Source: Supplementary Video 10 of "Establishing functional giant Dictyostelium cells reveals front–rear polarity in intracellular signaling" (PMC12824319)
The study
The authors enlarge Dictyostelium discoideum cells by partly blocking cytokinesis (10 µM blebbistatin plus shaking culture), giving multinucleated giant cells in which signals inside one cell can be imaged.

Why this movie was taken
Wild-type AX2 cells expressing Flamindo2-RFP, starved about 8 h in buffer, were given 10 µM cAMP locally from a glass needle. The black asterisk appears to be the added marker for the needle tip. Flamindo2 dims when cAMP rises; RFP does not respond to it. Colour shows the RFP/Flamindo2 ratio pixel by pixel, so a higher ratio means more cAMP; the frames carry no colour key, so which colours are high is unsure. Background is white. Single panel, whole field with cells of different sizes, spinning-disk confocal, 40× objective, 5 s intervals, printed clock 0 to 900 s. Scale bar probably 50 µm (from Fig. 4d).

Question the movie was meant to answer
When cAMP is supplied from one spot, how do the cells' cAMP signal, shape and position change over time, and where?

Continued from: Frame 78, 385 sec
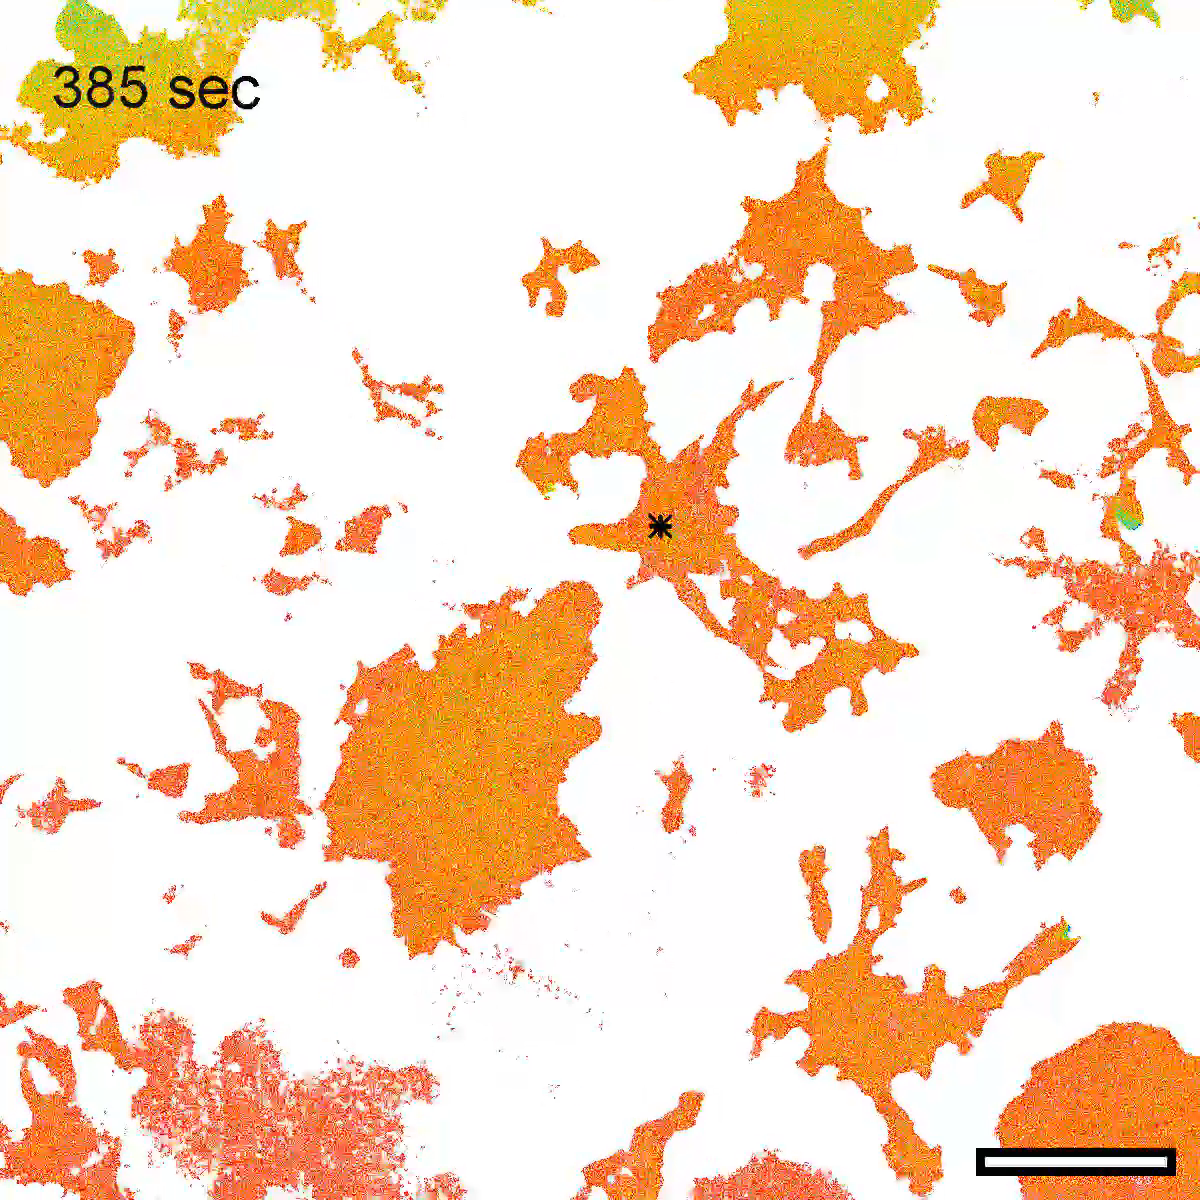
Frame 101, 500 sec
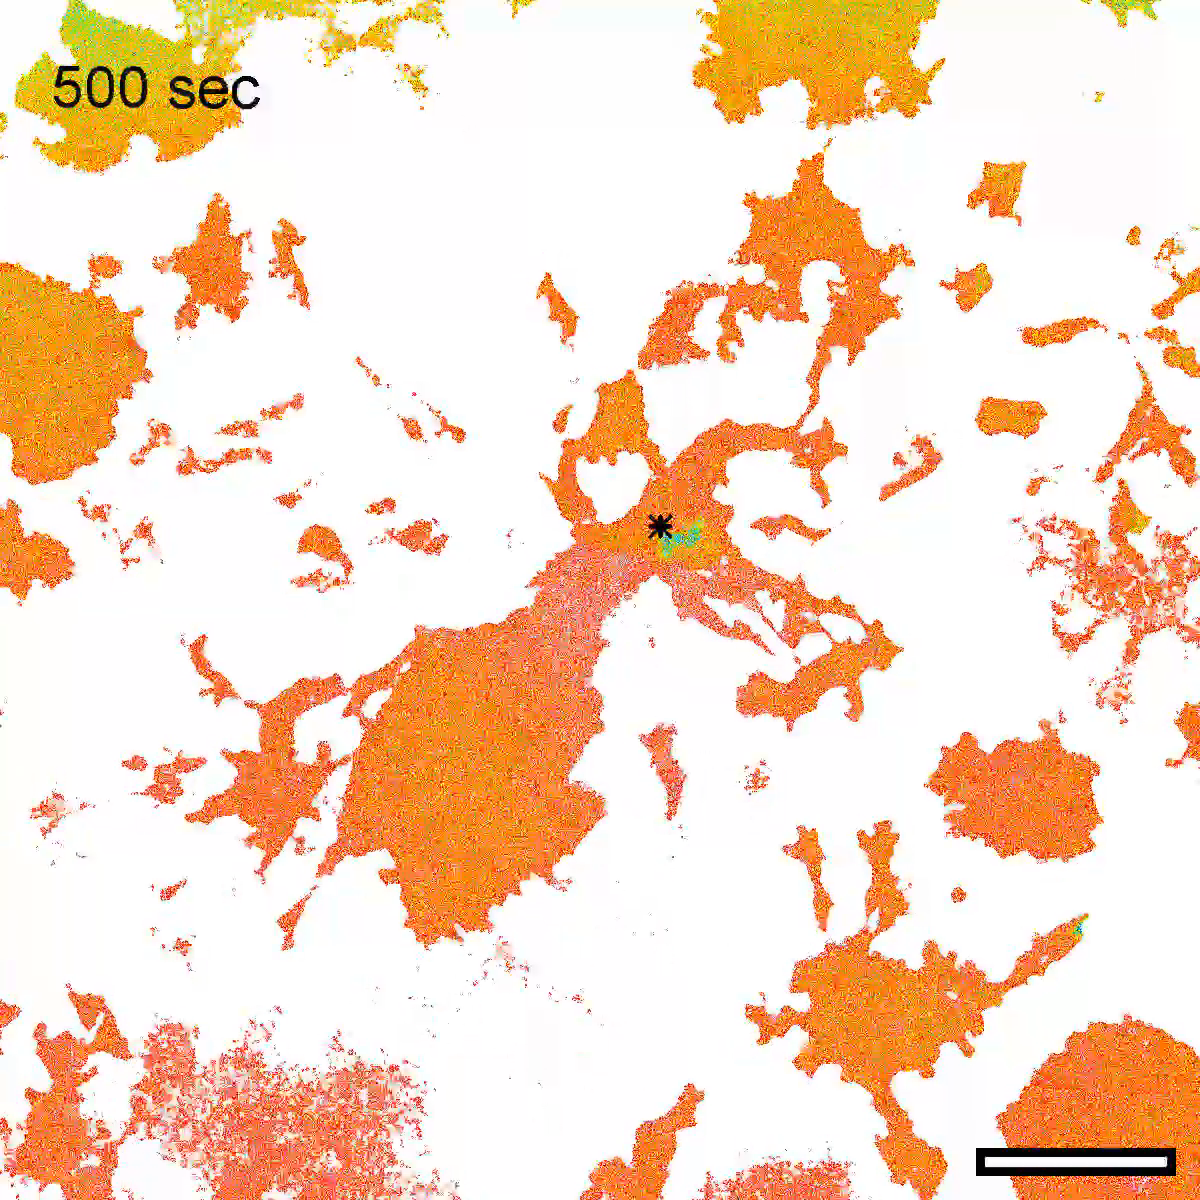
The giant cell now reverses its retreat and polarizes toward the source. Its needle-facing corner bulges, mostly from 425 s, advances about 12 µm to reach the needle cell by about 460 s, and widens into a broad front. This corrects my doubt at 385 s that it was being recruited. Renewed cAR1-biased actin assembly would explain it; the rear has shifted only a few micrometres, so the cell is stretching more than migrating.

The front also develops the first graded RFP/Flamindo2 change in this giant cell. It starts at the advancing corner from about 440 s, before contact, and spreads back some 30 to 40 µm by 500 s, leaving most of the body barely changed. Processes on the other side of the needle join it from about 480 to 500 s. Thin, newly spread cytoplasm could do this at the front, but not easily in processes already in place, so a local cAMP rise starting to spread is more likely.

A spot beside the tip appears and grows, shifting the opposite way, so the two cannot both mean rising cAMP. It lies just across the tip from the earlier spot, which favours needle contact or overlap over a fixed cell response.

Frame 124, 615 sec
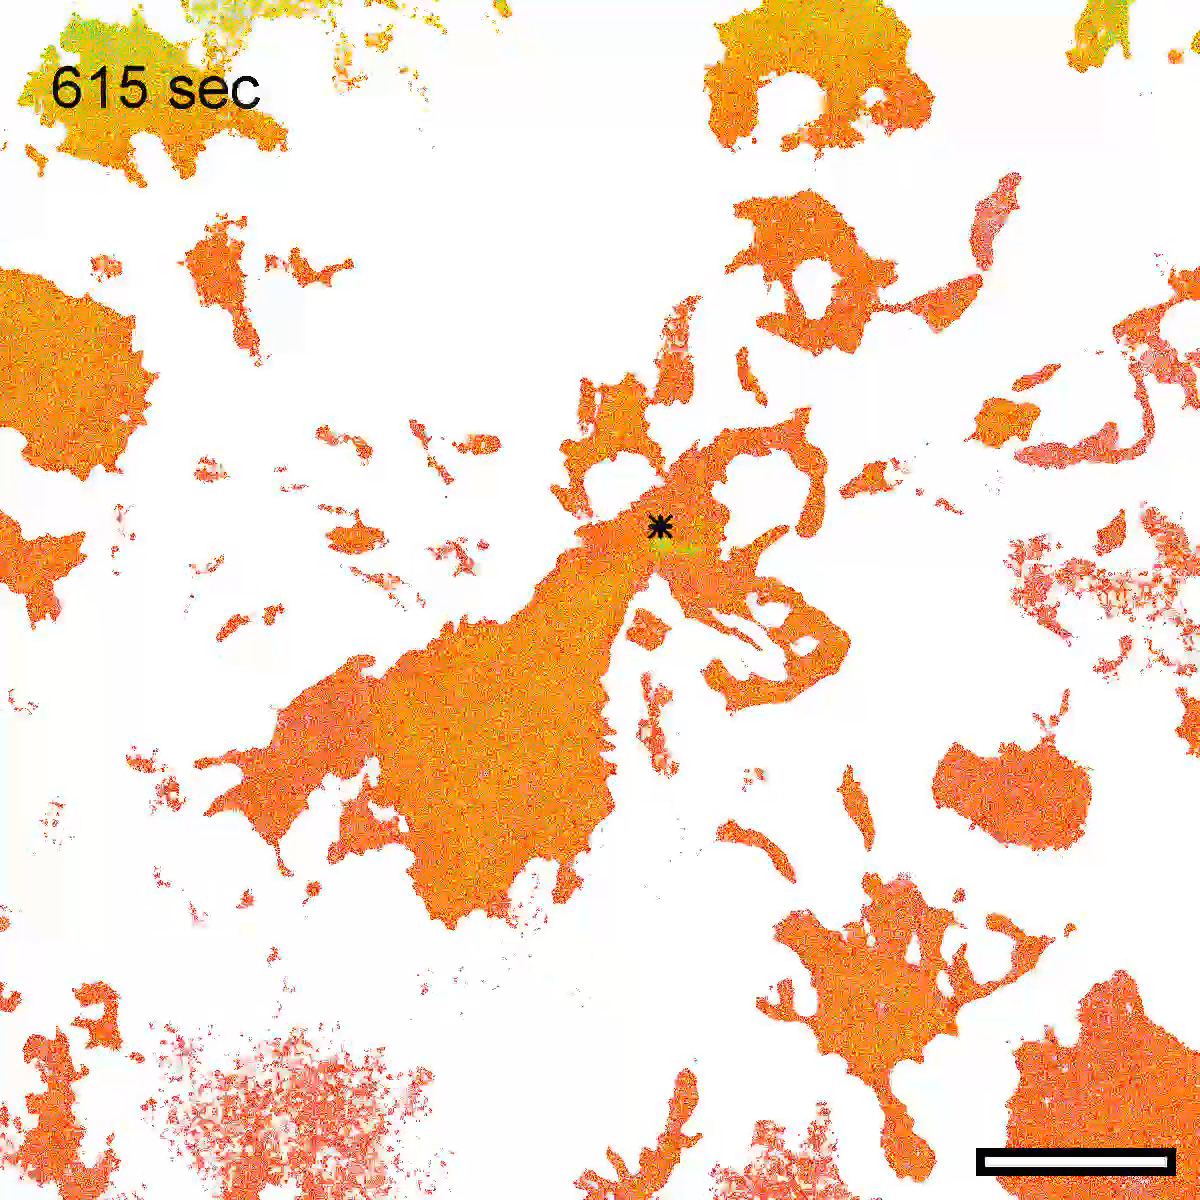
The system now fires a travelling cAMP relay wave. The RFP/Flamindo2 shift at the giant cell's front moves back along its side by 540 s, while the front recovers between about 560 and 590 s. The processes beside the needle, already shifting at 500 s, peak at about 530 to 560 s, followed by the lobed cell above and the giant cell's side neighbour by about 560 to 580 s. By 575 to 615 s the wave reaches cells 100 to 115 µm away, and at 615 s it is rising in the branched cell about 130 µm away, roughly 60 to 80 µm/min overall. This order and recovery correct my thin-cytoplasm reading and fit cAR1-driven cAMP synthesis and secretion, followed by adaptation and breakdown. The shift probably marks rising cAMP, which would make the opposite, fading tip spot no part of the wave. The cell about 105 µm away that pulsed at about 170 s peaks again at about 585 s, an interval near the 6 min rhythm known for aggregating cells (PMC10865387), so the needle may have set where the wave began more than whether it came.

Because recovery starts where the wave began, the giant cell carries a moving pulse rather than one uniform rise. Keeping its front at the needle cell, it now also moves as a whole: its rear advances about 5 to 8 µm and its centre about 5 µm. Large cells on the far left show no clear pulse yet, and the distant giant cell only drifts.

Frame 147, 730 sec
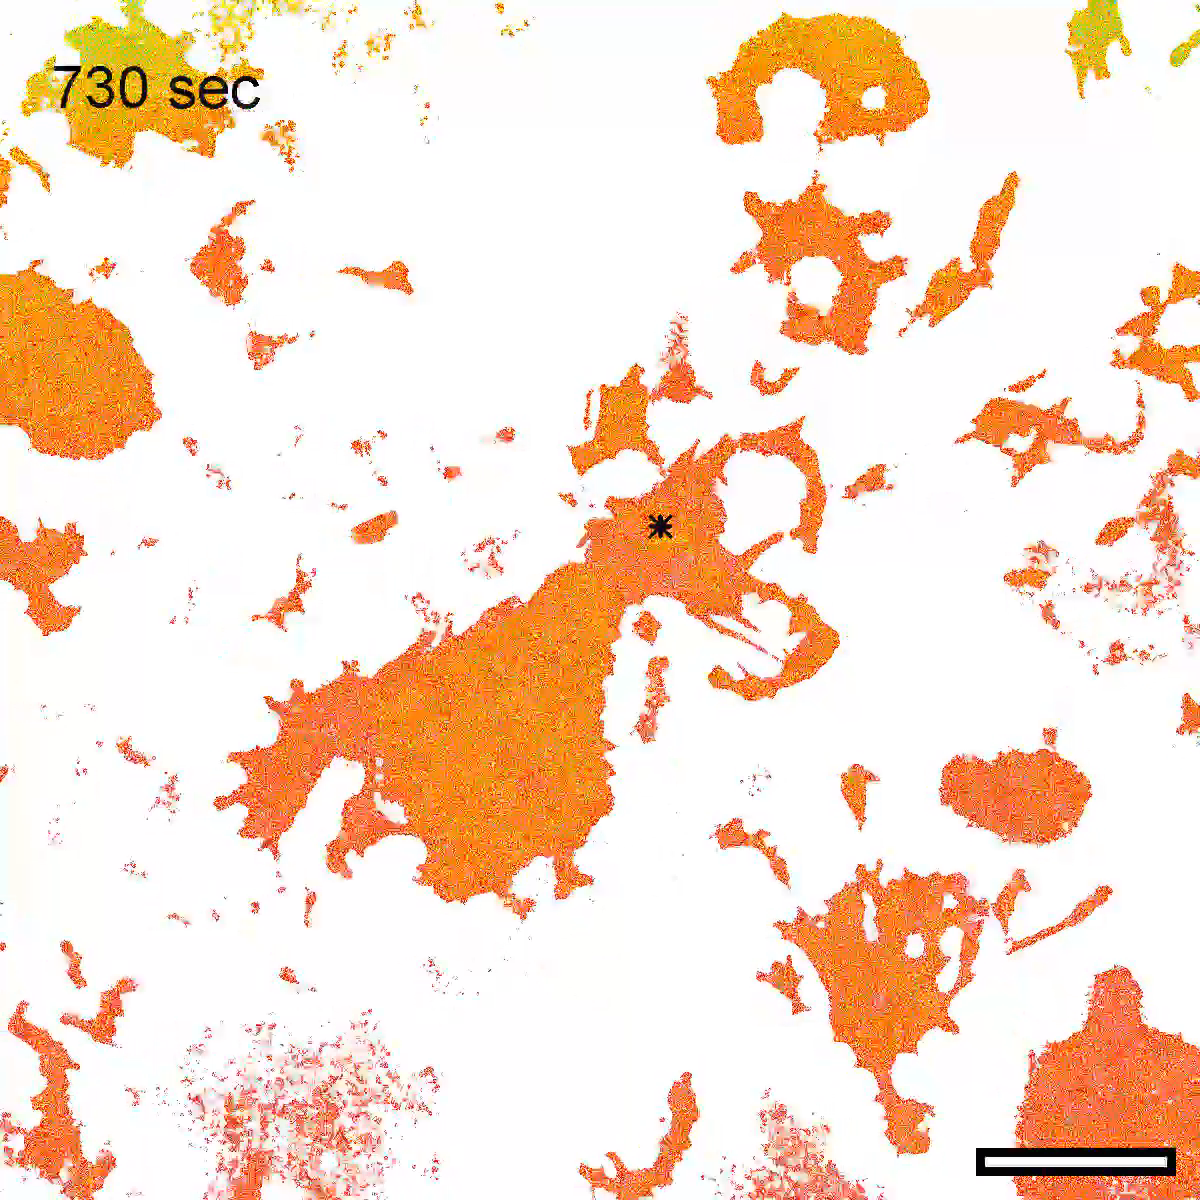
The cAMP relay wave now runs out through the outer cells and then decays. The slender cell about 100 µm beyond the needle recovers its RFP/Flamindo2 ratio by about 670 to 680 s, and the branched cell farther out by about 690 s, keeping the outward order. Receptor adaptation and cAMP breakdown probably drive recovery. The distant giant cell shows no clear pulse: its ratio creeps up evenly from about 500 s across all of the visible body and does not fall back, which fits slow drift better than a wave. Large cells on the far left also show no clear pulse.

The giant cell broadens its neck to the needle while its rear edge advances about 5 µm, so it keeps moving toward the source as a whole, probably with myosin II drawing in the rear. Other cells lose contacts: the lobed cell withdraws one arm and the netlike cell becomes more compact, perhaps a post-pulse contraction.

The tip spot fades after about 670 s. Meanwhile a modest wave-like shift returns at the giant cell's front, possibly a second pulse, or just the needle cell spreading over it.

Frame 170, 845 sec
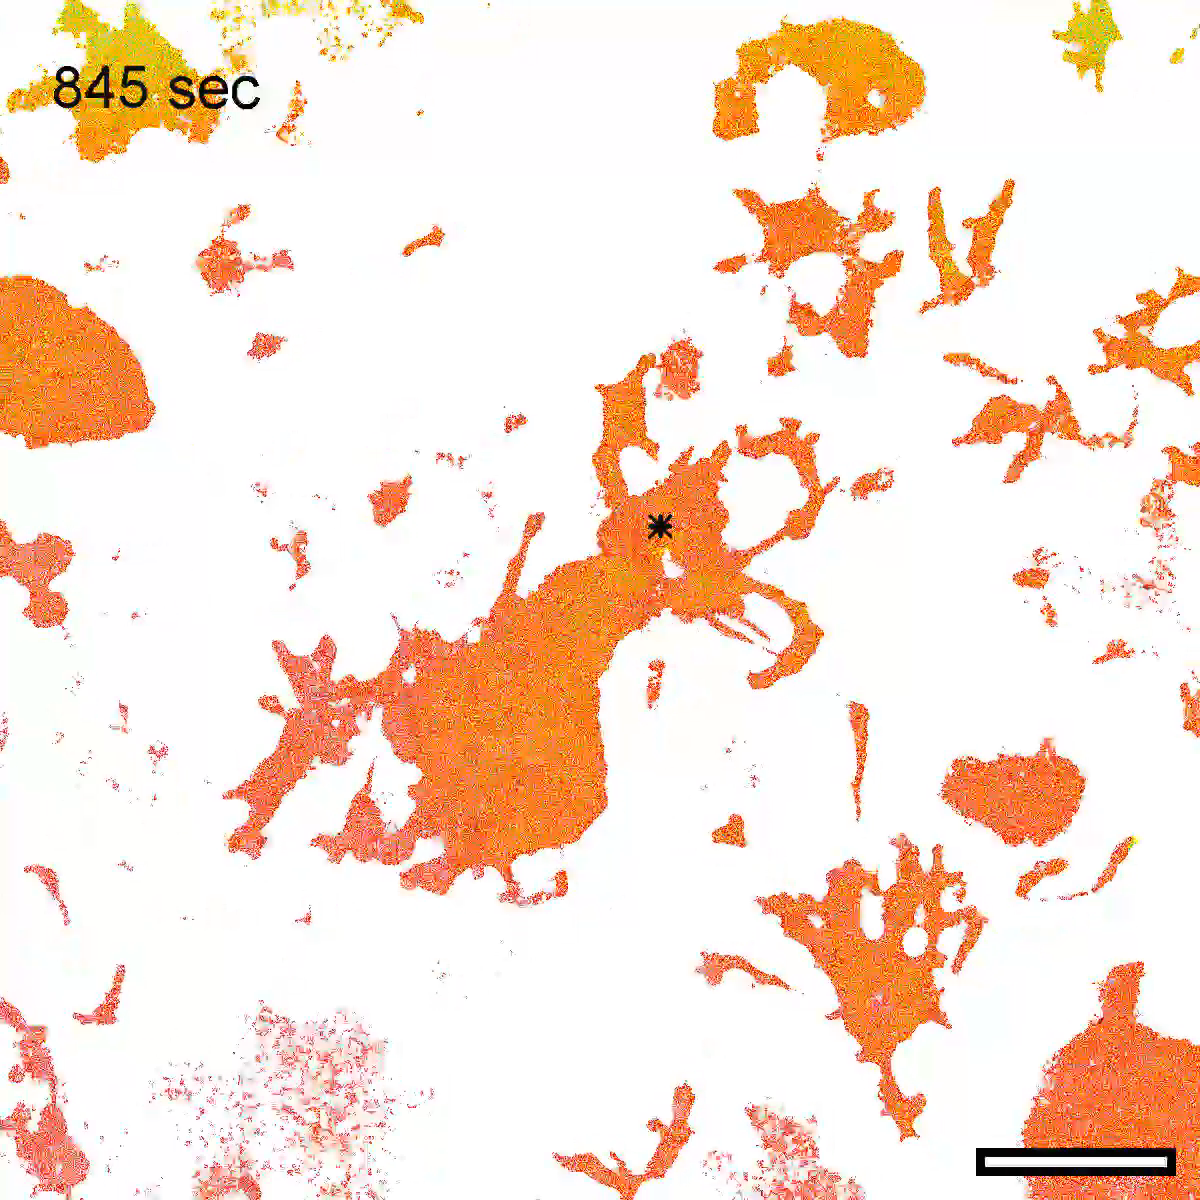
A second cAMP relay wave crosses the central cells, and it comes from the side away from the needle. Large far-left cells shift their RFP/Flamindo2 ratio weakly from about 750 to 780 s, small far-left cells clearly by about 805 s, and the giant cell's side neighbour at 805 to 825 s. By 845 s it reaches the giant cell's adjoining flank and rear, leaving the front unshifted. This order suggests a natural pacemaker outside the field rather than the needle, and a gradient inside one cytoplasm; thinning at the rear could add to it. The front's modest shift at 730 s fades without spreading, so my suggestion of a second pulse there looks wrong. The distant giant cell takes no visible part.

The solid rear of the giant cell draws forward by about 8 µm while its neck stays joined at the needle, so migration as a whole is clearer, probably powered by myosin II. From about 800 s, as the wave nears, thin perforated lobes spread back over the ground just left, and the side neighbour pulls partly away and sends out finger-like arms. The lobed cell rebuilds its arm to the needle cell by 825 s. The tip spot returns from 770 s around an opening hole, favouring needle contact or thin cytoplasm.

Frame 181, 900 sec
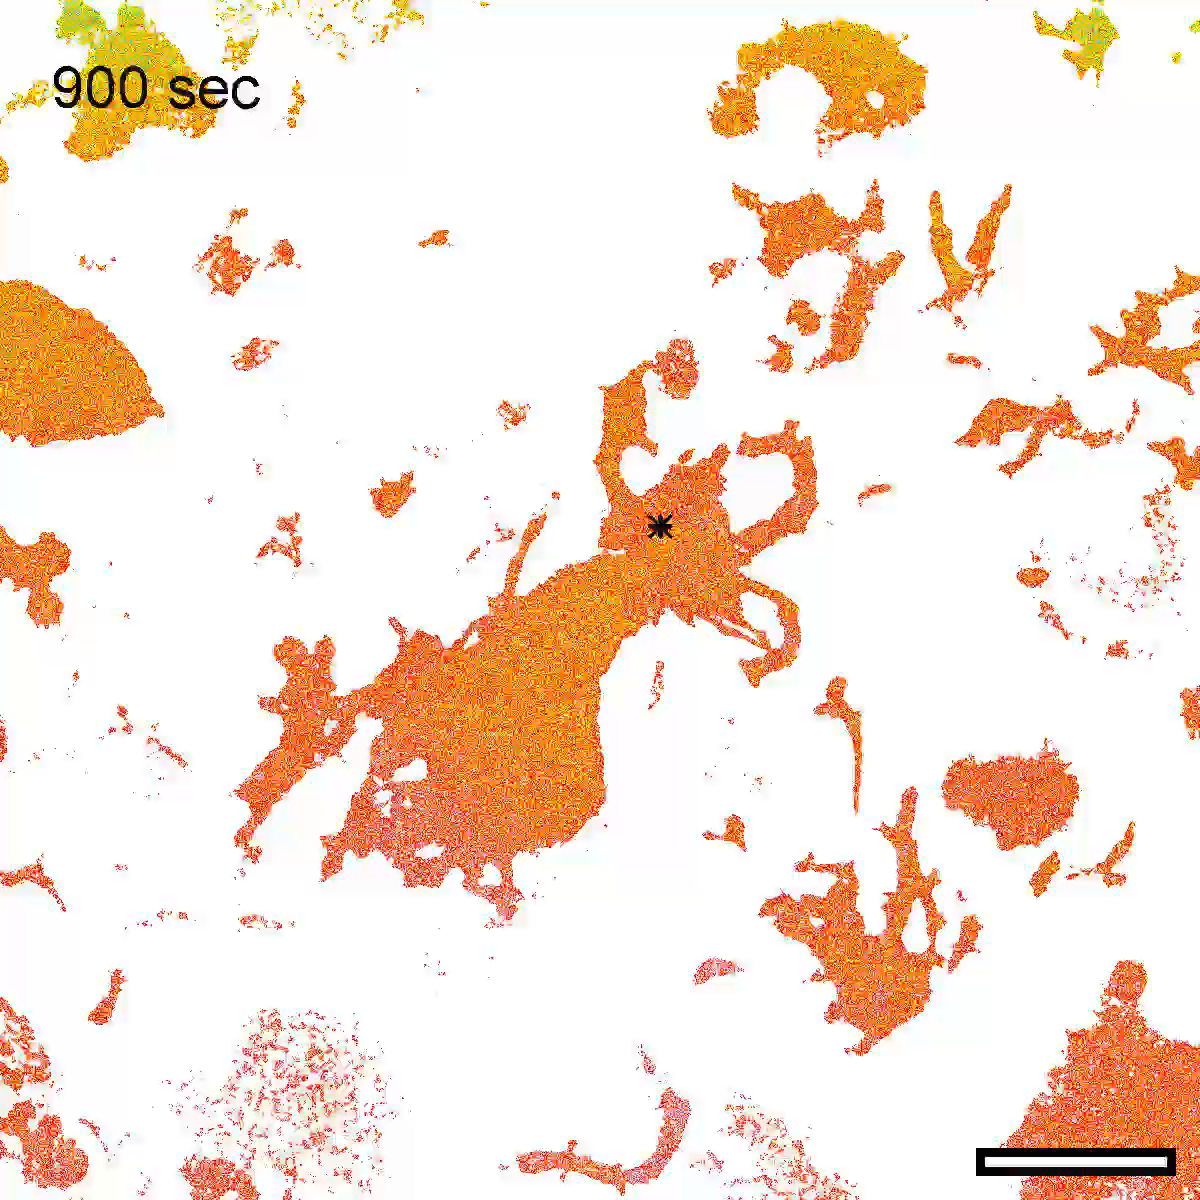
The second cAMP wave passes through the rear of the giant cell and begins to recover behind itself, confirming that it came from the side away from the needle. The small far-left cells recover their RFP/Flamindo2 ratio by about 880 s, cells at the lower-left edge only partly, and the side neighbour by 900 s. Within the giant cell, the shift moves into the lower rear while the upper part of the flank it entered first recovers, and the slender cells beyond shift by 880 to 900 s. It has not crossed to the front by the end. Constant needle cAMP may keep cAR1 adapted there, or the pulse may simply be arriving late.

The giant cell's rear lobes thicken outward and join or overlap a small neighbour, so its advance stops for now; the incoming wave may be drawing these protrusions. Even so, its centre lies about 18 µm nearer the needle than at time zero, most of it gained after 385 s, so the cell has migrated as well as stretched. The neck stays at the needle. The tip hole closes and its spot disappears, supporting thin cytoplasm or needle contact. The branched cell beyond extends an arm roughly needleward while its tail retracts, as in amoeboid migration.

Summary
Starved Dictyostelium cells sense extracellular cAMP through cAR1, which is known to bias actin-driven protrusion and to activate adenylyl cyclase. Secreted cAMP then relays the signal until adaptation and phosphodiesterases end each pulse. Here, the needle cell starts in what is probably the end of an earlier pulse. From about 130 to 250 s a pulse passes through cells 105 to 180 µm away, apparently from outside the field, without crossing the central giant cell. In the same minutes, an arm at the giant cell's corner, probably a separate small cell, and a small cell across the needle converge on the tip. The giant cell itself advances from 425 s, reaches the needle cell by about 460 s and builds a broad neck. A RFP/Flamindo2 shift, probably rising cAMP, begins at this front at about 440 s, moves back through the giant cell and outward through neighbours at roughly 60 to 80 µm/min, and ends in the outer cells by about 690 s. Another wave enters from the far left from about 750 to 805 s and crosses the giant cell's flank and rear, but has not reached its front by 900 s.

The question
Partly answered. The first 400 s bring no pulse to the central giant cell, only a drift shared by the whole field, while distant cells pulse. The early patch at the tip shifts the opposite way from the pulses and moves with holes, edges and contacts, so I do not count it as relay. One wave then starts near the needle (440 to 690 s) and travels away from it; the earlier and later waves come from elsewhere. Shape changes toward the source at 170, 270 and 425 to 500 s. The giant cell stretches into a neck and also migrates: its centre moves about 18 µm toward the needle, mostly after 385 s, until new rear lobes stop it at the end. Without a colour key, baseline or needle-off control, the direction of the cAMP change and its cause by the needle remain inferred.

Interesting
First, one cell about 105 µm away pulses at about 170 and 585 s, about 7 min apart, close to the 6 min rhythm known for aggregating cells (PMC10865387). The wave that starts near the needle may therefore be a natural beat whose starting point the needle moved. I am moderately sure of the times, unsure of the cause. Repeats with the needle switched on at different phases, and a buffer-filled needle, would test it. Protrusions beside the needle also come minutes before any pulse is seen there, so guidance may not need one; cells lacking adenylyl cyclase A would test that.

Second, the wave from the left had not entered the giant cell's needle-facing front by the end. Constant needle cAMP may keep receptors there adapted, giving one cytoplasm regions that differ in excitability. I am unsure, because the movie stops too soon. Longer imaging, with the needle withdrawn before a wave arrives, would separate refractoriness from late arrival.

Third, the giant cell and needle cell look continuous by 900 s, with no visible boundary in the ratio. This could be overlap, tight adhesion or, less likely, fusion; the authors outline the giant cell separately, and my confidence in fusion is low. Mixing cells with different cytosolic and membrane labels, imaged in z-stacks or with photobleaching, would show whether cytoplasm is shared.

